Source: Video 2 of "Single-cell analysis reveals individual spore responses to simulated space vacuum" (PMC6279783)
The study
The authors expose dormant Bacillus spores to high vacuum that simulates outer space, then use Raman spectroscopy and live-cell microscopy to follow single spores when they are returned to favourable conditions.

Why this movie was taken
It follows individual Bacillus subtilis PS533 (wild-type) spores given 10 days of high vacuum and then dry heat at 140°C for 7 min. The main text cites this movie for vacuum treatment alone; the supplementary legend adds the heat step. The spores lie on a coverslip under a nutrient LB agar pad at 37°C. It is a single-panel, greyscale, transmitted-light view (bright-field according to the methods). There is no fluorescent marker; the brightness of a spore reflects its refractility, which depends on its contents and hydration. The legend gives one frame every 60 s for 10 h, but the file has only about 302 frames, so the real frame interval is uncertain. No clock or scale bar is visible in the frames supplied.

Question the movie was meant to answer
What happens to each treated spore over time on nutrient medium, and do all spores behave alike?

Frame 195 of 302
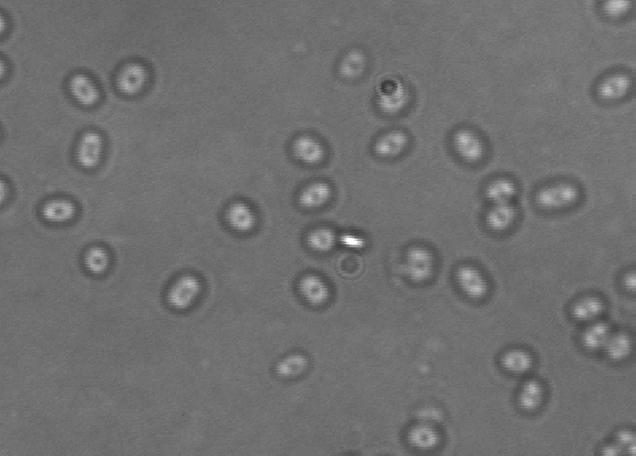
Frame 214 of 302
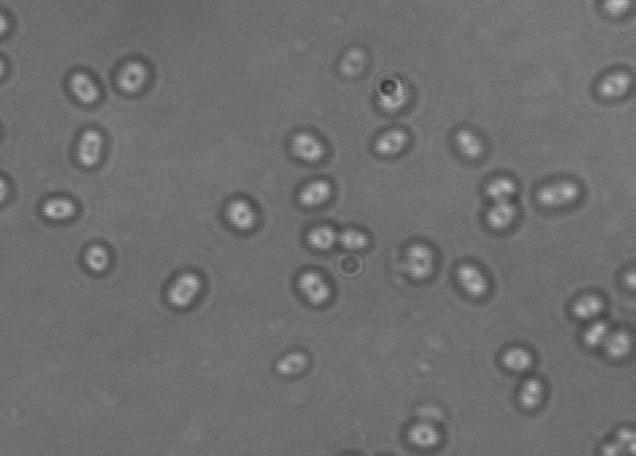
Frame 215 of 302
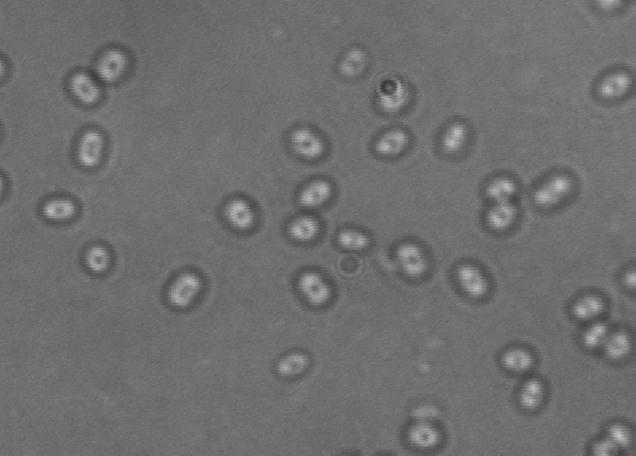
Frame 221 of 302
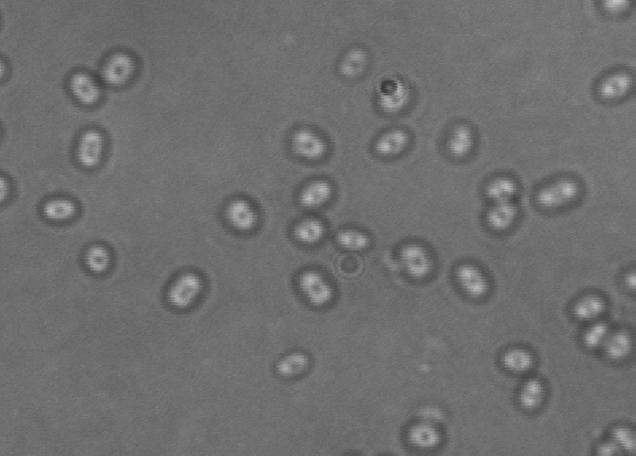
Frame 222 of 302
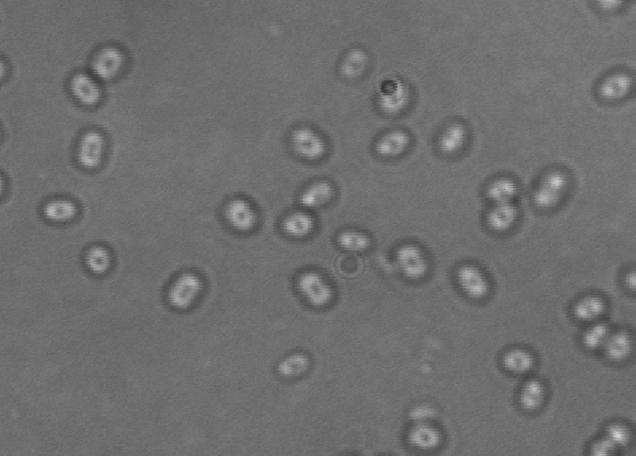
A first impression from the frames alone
A germinated spore enlarges for hours, then collapses within about two frames. Seen: this spore becomes pale at about 78-83, enlarges through 233-241, then is smaller and lower in contrast with a dark centre by 250. The notes time the fall at 242-244. No rod emerges beside it. Inference: it restarted metabolism and built turgor, then a weakened wall or membrane failed, so some non-survivors may die during attempted growth rather than fail to wake. A change in tilt or a torn coat could contribute.

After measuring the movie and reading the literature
Swollen spore suddenly fades without hatching
One of 24 tracked bacterial spores given vacuum and dry heat woke up, swelled by 35 to 40%, then within two frames lost about two fifths of its brightness and kept a dark centre with no cell emerging, as if its contents had leaked out while it was trying to grow.

A reviving Bacillus spore loses refractility, swells inside its coat, splits the coat and grows as a rod. Here spores given vacuum and dry heat nearly all germinate but almost none grow. Do the others stop, or try and fail?

First, the limits. There is no dye, no cytoplasmic marker, no focus series and no second treated movie, so death, leakage and their cause cannot be tested. The case rests on 1 of 24 tracked spores.

That spore germinates at frames 76-83 and enlarges from 464 to 648 px by frame 242, 1.35-fold over its frame 113-130 size. Among 15 other measurable non-growers, eight stay within 5%, four reach 1.09-1.19, two 1.26-1.27 and one reads 0.87. The target is the extreme of a graded range, and swelling alone does not predict its fate. Across frames 242, 243 and 244 its mean brightness then drops from 25.0 to 16.7 to 14.6. Integrated brightness falls 41%, area only 5%. 'Collapse' therefore describes its optical contents, not its outline. The centre becomes darker than background and stays so; no other tracked spore shows this in frames 157-265. Afterwards one other has a single-frame dip, at a jump. No splice, repeat or shared focus change falls there.

Two results weaken the reading. Healthy cells splitting their coats in the untreated movie lose similar contrast, so contrast loss is not proof of lysis; but they enlarge and do not acquire a deeply dark centre, whereas the target produces no rod or shed coat. And the target shifts about 2 px and had a smaller dark spot earlier, so local tilt or height change remains possible. Earlier whole-field focus excursions never reproduced its final image, though the spore was then smaller.

Loss of contents during abortive outgrowth is the best account, at about 0.62. Restarted metabolism, turgor and wall or membrane failure are inferred.

The paper does not report this event. It says dead spores did not lyse and vacuum-killed spores did not outgrow, and traces only growers. Yet its stills show unremarked swollen or crumpled bodies in Fig. 5f (same treatment) and Fig. 7f (vacuum-treated mutant). The no-lysis statement concerns vacuum alone, so this case qualifies rather than refutes it. The nearest opened paper, PMC6002552, shows drug-associated lysis after hatching; what remains new is a fall before any visible emergence, without a drug, in one cell.

Decisive test: many such spores with a cytoplasmic fluorescent protein, an impermeant DNA dye and a focus series, with and without an osmotic stabiliser.

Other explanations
1. Tilt or height step of this spore alone: about 0.18. For: about 2 px shift; focus strongly alters contrast and central darkness, and the darkest pixel was already -3.6 to -8.8 at frames 106-142. Against: no whole-field focus state before 242 took the r<4 centre below +1.7 or matched the final image; outline and long axis barely change (34.4 to 32.9 px). A single-spore height change outside that range is not excluded.
2. Coat splitting or normal emergence, including the slight length decrease at Telong in the paper: about 0.12. For: similar contrast drop and a slight shortening. Against: no enlargement, bulge, shed coat or rod in the rest of the movie. A torn coat could accompany loss of contents.
3. Passive swelling of a dead germinated spore, then late autolysis: about 0.08. For: graded swelling occurs in 6 of 15 other non-growers (above x1.05), and no metabolic marker exists. Against: most swell much less than the target.
4. Splice, repeat, stage or shared focus jump: <0.01.
5. Pushing by the rod: <0.01; contact is only about frame 266-274.

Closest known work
NEAREST, opened (selected passages): PMC6002552, live imaging of B. subtilis spores with antibacterial compounds. Same: bulging then sudden lysis early after revival, attributed to wall weakening. Differs: drug present, about 2.5 h AFTER the cell left its coat. New here: loss of contrast before any visible emergence, in a vacuum-plus-heat spore without a drug, 1 cell.
PMC6168669 (opened, selected passages): antimicrobial peptides shrink and perturb the inner membrane of germinated spores and block bursting. Same: failure inside the coat. Differs: peptide, membrane stain, no late fall after swelling.
PMC6279783 (opened): source; no collapse described; unremarked abnormal bodies in Figs 5f and 7f.
PMC3607599 (opened, selected passages): area jumps UP at coat bursting after 85°C treatment, opposite to this event; collapse not in the passages read.
PMC5013045, PMC4947961, PMC4746229: search-result openings only, not opened.
Memory lead only: oxidant-damaged spores with a fragile inner membrane (Cortezzo 2004).

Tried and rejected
Searched all 24 tracks for similar steps: only germination (L), the emerging rod (M), rotations (including I, log RMS -0.20 at 212 with an unchanged centre) and the shared focus change. Dropped RMS contrast alone as a sign of lysis, because coat splitting matches it. Dropped 'non-growers do not swell': 6 of 15 exceed x1.05. Dropped 'no dark spot before': a smaller one existed. Focus-series matching found no equivalent but is confounded by growth. Touching spores (K, N, O, B, W) give unreliable sizes. True time unresolved (302 frames against the stated 10 h at 60 s). Ten searches found no matching report; paywalled work was out of reach.

